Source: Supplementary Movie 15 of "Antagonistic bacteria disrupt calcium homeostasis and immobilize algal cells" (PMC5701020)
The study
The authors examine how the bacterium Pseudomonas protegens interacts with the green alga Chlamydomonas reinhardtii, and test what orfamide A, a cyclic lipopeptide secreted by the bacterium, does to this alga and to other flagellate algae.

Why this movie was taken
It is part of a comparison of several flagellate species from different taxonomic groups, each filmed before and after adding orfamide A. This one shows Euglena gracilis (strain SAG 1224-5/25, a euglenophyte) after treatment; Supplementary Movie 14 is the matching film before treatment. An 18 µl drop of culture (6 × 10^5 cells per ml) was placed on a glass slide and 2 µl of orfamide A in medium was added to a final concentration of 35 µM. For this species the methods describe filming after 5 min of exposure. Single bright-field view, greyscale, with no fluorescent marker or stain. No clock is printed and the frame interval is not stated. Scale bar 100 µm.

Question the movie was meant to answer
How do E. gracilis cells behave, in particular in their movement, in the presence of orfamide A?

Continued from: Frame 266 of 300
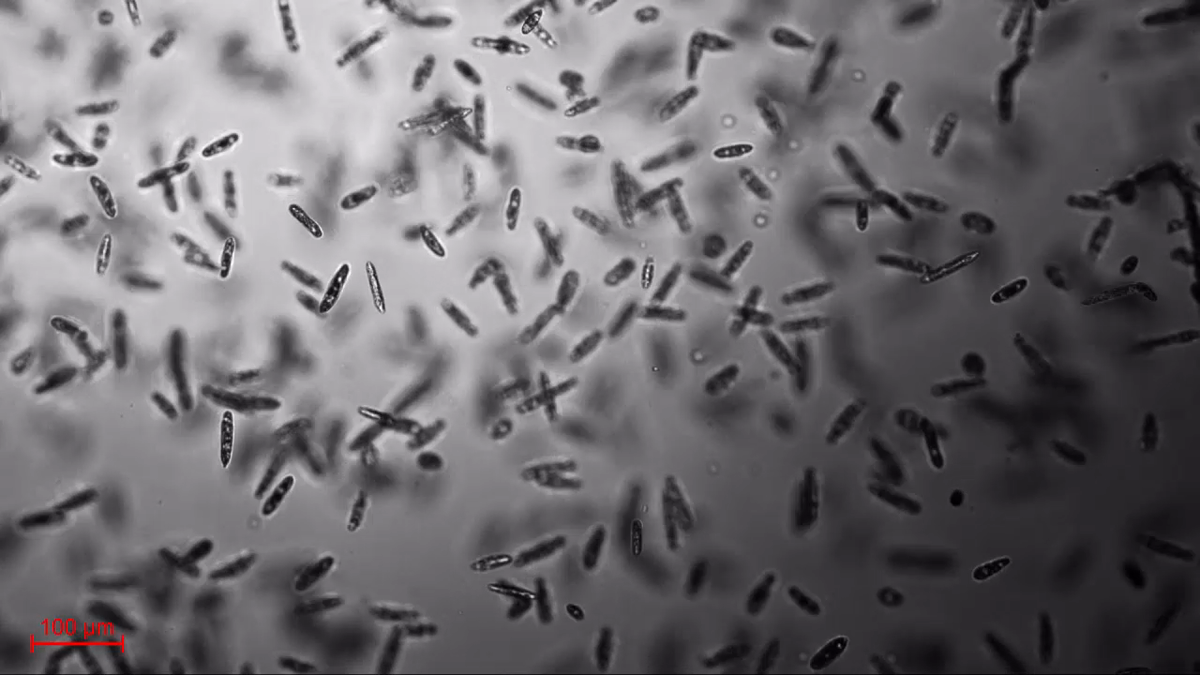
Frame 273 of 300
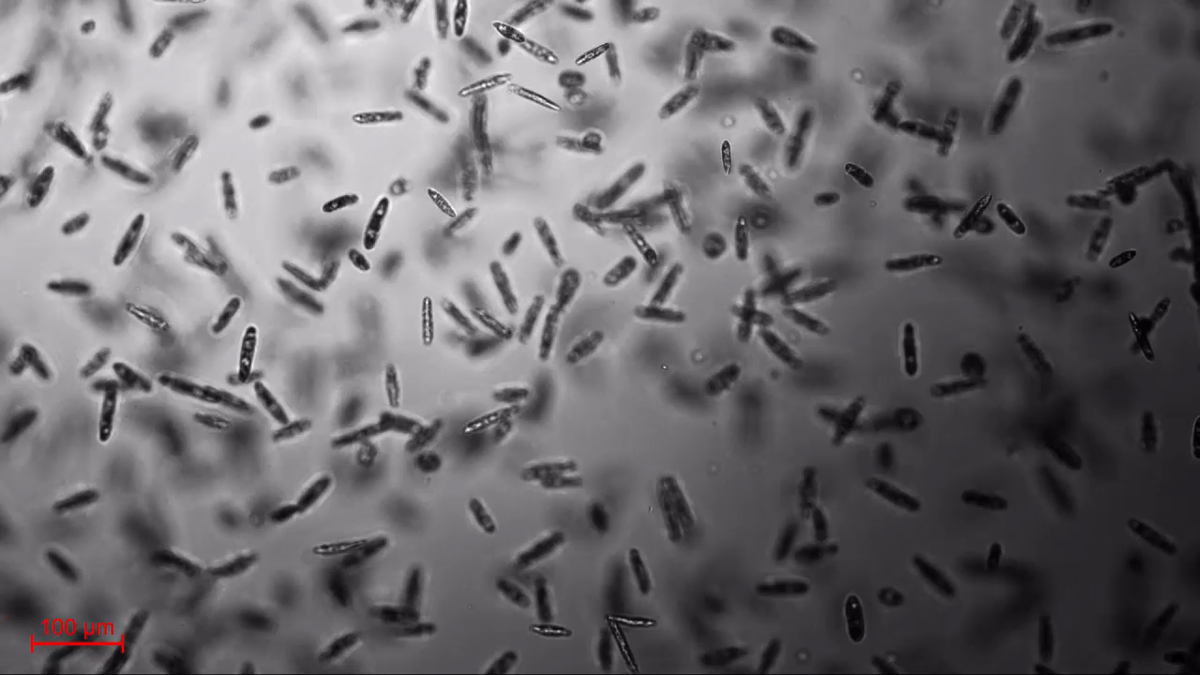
Swimming under orfamide A continues, and these Euglena now show how body gyration can trade against forward progress. One granule-rich spindle advances only about 40 µm in 7 frames: its long axis swings through roughly 100°, shortens when steep, then swings partly back. Two other stiff cells, holding their axes close to their heading, each cover about 85–95 µm, or 12–13 µm per frame. A wide helical swing or active turn probably diverts the slow cell's thrust from forward travel, so slow displacement alone is not evidence of a weakened flagellum. A slender cell sits between these extremes, keeping about 12 µm per frame while its axis wobbles and its path bends by some tens of degrees.

The swimmers leave in different directions past resting cells that keep their places and angles. One very long dark profile, about 100 µm, is probably two cells overlapping end to end, not one stretched cell. No rounding trend or lysis is visible.

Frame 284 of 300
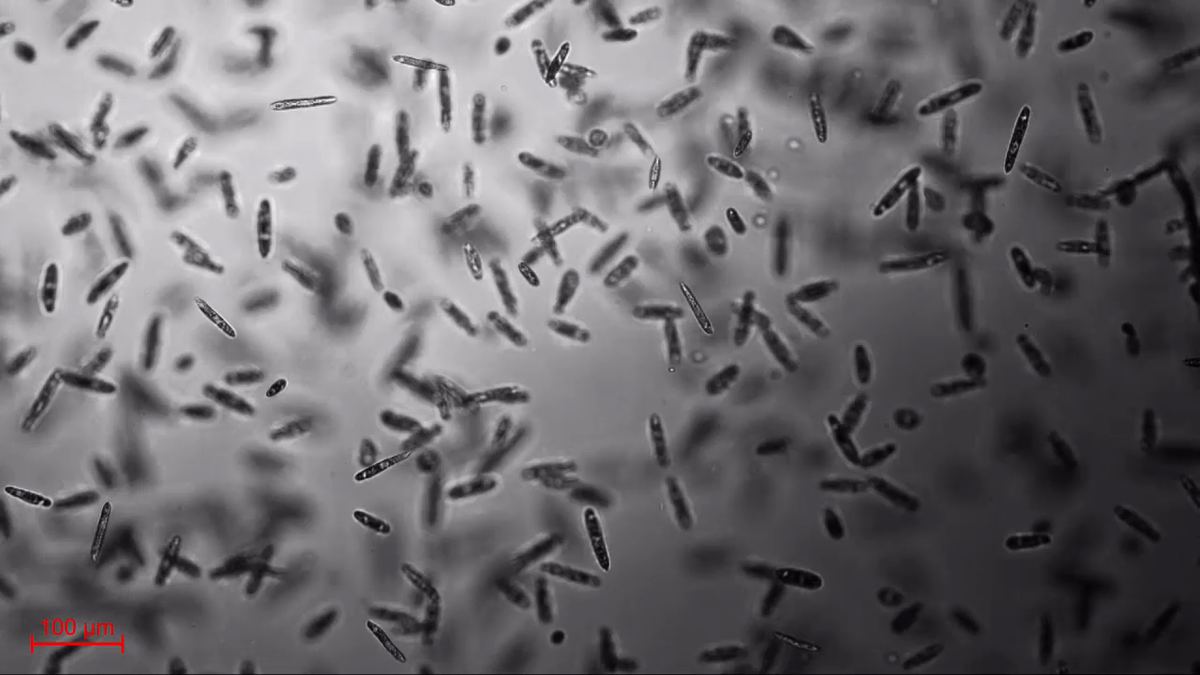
These Euglena keep propelling themselves near the end of the film, and one shows how motility can persist with little net travel. A slender cell with refractile contents shifts only some 40–50 µm in 11 frames, yet its long axis repeatedly swings one way and then the other, its profile shortening in between. Repeated swings fit wide gyration better than a single turn, and suggest an active flagellum whose thrust mostly rotates the body. Whether untreated cells do this as often needs the matching film.

Close by, a stiff granule-rich spindle runs almost straight for about 135 µm, still about 12 µm per frame, so orfamide A has brought no visible late decline in thrust.

The 100 µm profile noted last separates within two frames into two cells, confirming overlap rather than abnormal elongation. The tapered cell and other resting neighbours stay put, with no lysis or rounding trend visible.

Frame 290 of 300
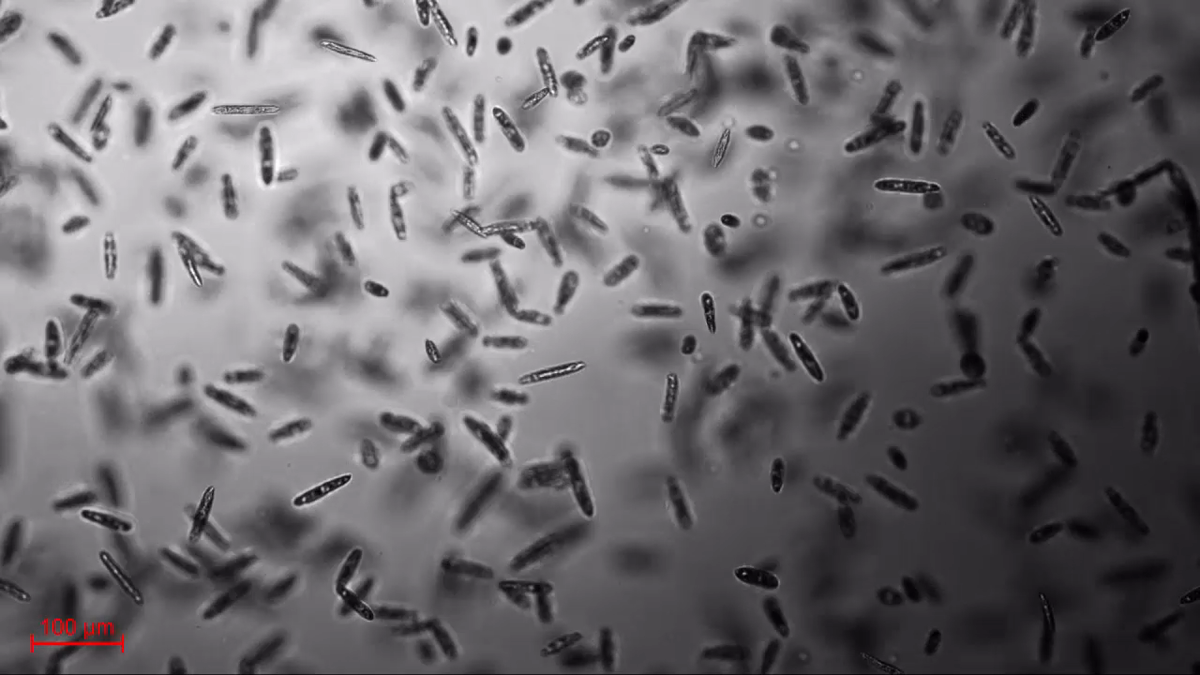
Rotation of the body during swimming is now the clearest sign of a working Euglena flagellum. One small cell travels about 50 µm in 6 frames while its profile goes from short and oblique to a slender spindle, back to short, then long again. A tilted, stiff body precessing about its path would give this repeating sequence. Metaboly is less likely because progress continues throughout, although the axial roll is still not resolved.

A slender cell likewise swings its axis by about 10–20° and back while advancing roughly 65 µm, ending over a resting cell that does not shift. A darker spindle runs nearly straight for about 80 µm, or 13 µm per frame, so thrust still matches earlier rates. These swimmers share the same short steps, which points to uneven frame timing, not pulsed beating.

The resting neighbours hold position, with no visible lysis or rounding trend. Orfamide A has therefore not abolished coordinated swimming in these cells; any subtler change needs the untreated film.

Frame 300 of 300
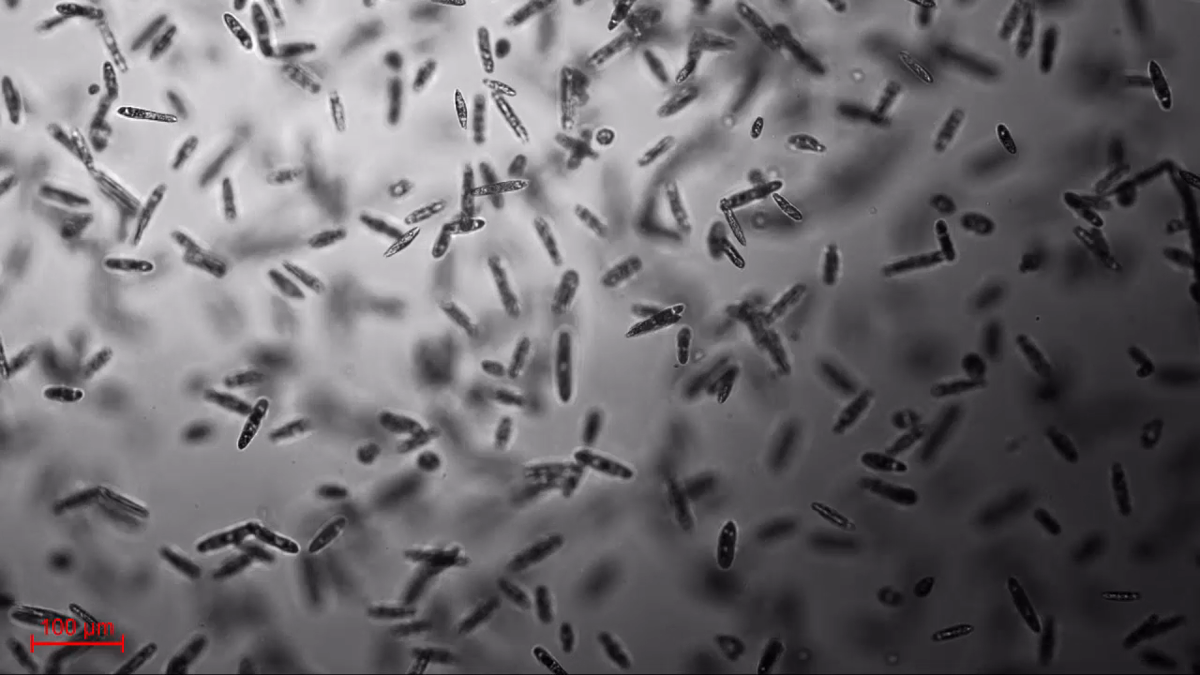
The Euglena end the film still swimming, with thrust and body gyration both working. One slender cell advances about 75 µm in 7 frames, near 11 µm per frame, while its long axis swings by some 20° and back. A smaller cell covers about 90 µm in 8 frames as its profile goes from slender to short to slender again. Progress throughout such a cycle favours a stiff body precessing under flagellar drive over metaboly. A broad cell, nearly 80 µm long, holds its axis along its path and moves faster, about 80 µm in the last 5 frames.

Several swimmers pile up over one another, then begin to separate, again like chance crossings. The tapered cell and a small oval neighbour stay put; this neighbour has earlier looked both round and longer in the same place, so a tilted spindle fits better than a contracted casualty.

At 35 µM, then, orfamide A causes no visible population-wide immobilisation or lysis here. Swimmers on straight runs cover about 10 µm per frame, as untreated cells do, so no slowing is apparent if both films share a frame interval. More cells rest, and for longer, than in the untreated film, but settling time and focal depth may explain that.

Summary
Euglena gracilis swims by beating one emergent flagellum, which pulls the stiff, pellicle-bounded body along a helical path while rolling it about its axis (PMC8075587). Timing is given in frames because neither clock nor frame interval is available; filming followed about 5 min of orfamide A. From frame 1 the cells were mostly elongated and intact. By frame 39 many were clearly swimming, while others held their places. Straight-running swimmers covered about 10 µm per frame (mostly 7–13, with one near 18) from start to end, without decline. Around frame 225 one cell's axis swung as its path weaved. A cell turned by about 60° and swam off near frame 266, and repeated gyration with slow or steady progress followed in frames 273–300. This fits flagellar drive with body precession, although flagella and axial roll were unresolved. The resting group stayed similar in size, but some members tilted between spindle and ring-like profiles, crept or left. Most clumps and long profiles proved to be overlaps. Neither lysis nor a rounding trend appeared.

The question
Many E. gracilis cells keep swimming in 35 µM orfamide A, with sustained thrust, turns and gyration, so the compound causes no population-wide immobilisation or lysis within this film. In Chlamydomonas it disturbs calcium balance and removes the flagella within about a minute (PMC11009677); nothing comparable is seen here across the population. Movie 14, before treatment, gives nearly the same straight-run rate, about 11 µm per frame, and the same uneven frame timing, so no slowing is evident, provided the frame interval matches. Resting differs: over 9 frames about 29% of isolated treated cells stay unchanged against 9% of untreated ones. Of the resting profiles present at the start, nearly half last 60 frames or more with treatment, against about a tenth without. The cause is open, because the two films are focused at different depths relative to the resting layer, treated cells had longer on the slide, and untreated cells also settle as their film runs. Loss of flagella in individual cells cannot be excluded.

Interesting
First, the resting group is larger and steadier than before treatment, yet it exchanges members with swimmers: cells leave after long rests near frames 97–115 and 227–240, and another site is occupied from about frame 110 onward. That suggests settling or reversible attachment more than paralysis. Confidence in the exchange is high, in an orfamide A effect low; a solvent control matched for waiting time and focus would test it.

Second, some resting cells change between a long spindle and a compact ring without leaving, as between frames 39 and 153. Tilting to end-on fits most; one flask-shaped cell near frames 136–160 may be contracting. Untreated Euglena include a few compact or flask-shaped cells too, so this need not be injury. Focal stacks would separate tilt from metaboly.

Third, a small round cell beside a resting spindle stays round from frame 1 to 300, unlike its tilting neighbours. It could be steadily end-on, encysted or a contracted casualty. Confidence in its identity is low; a viability dye and washout would help.

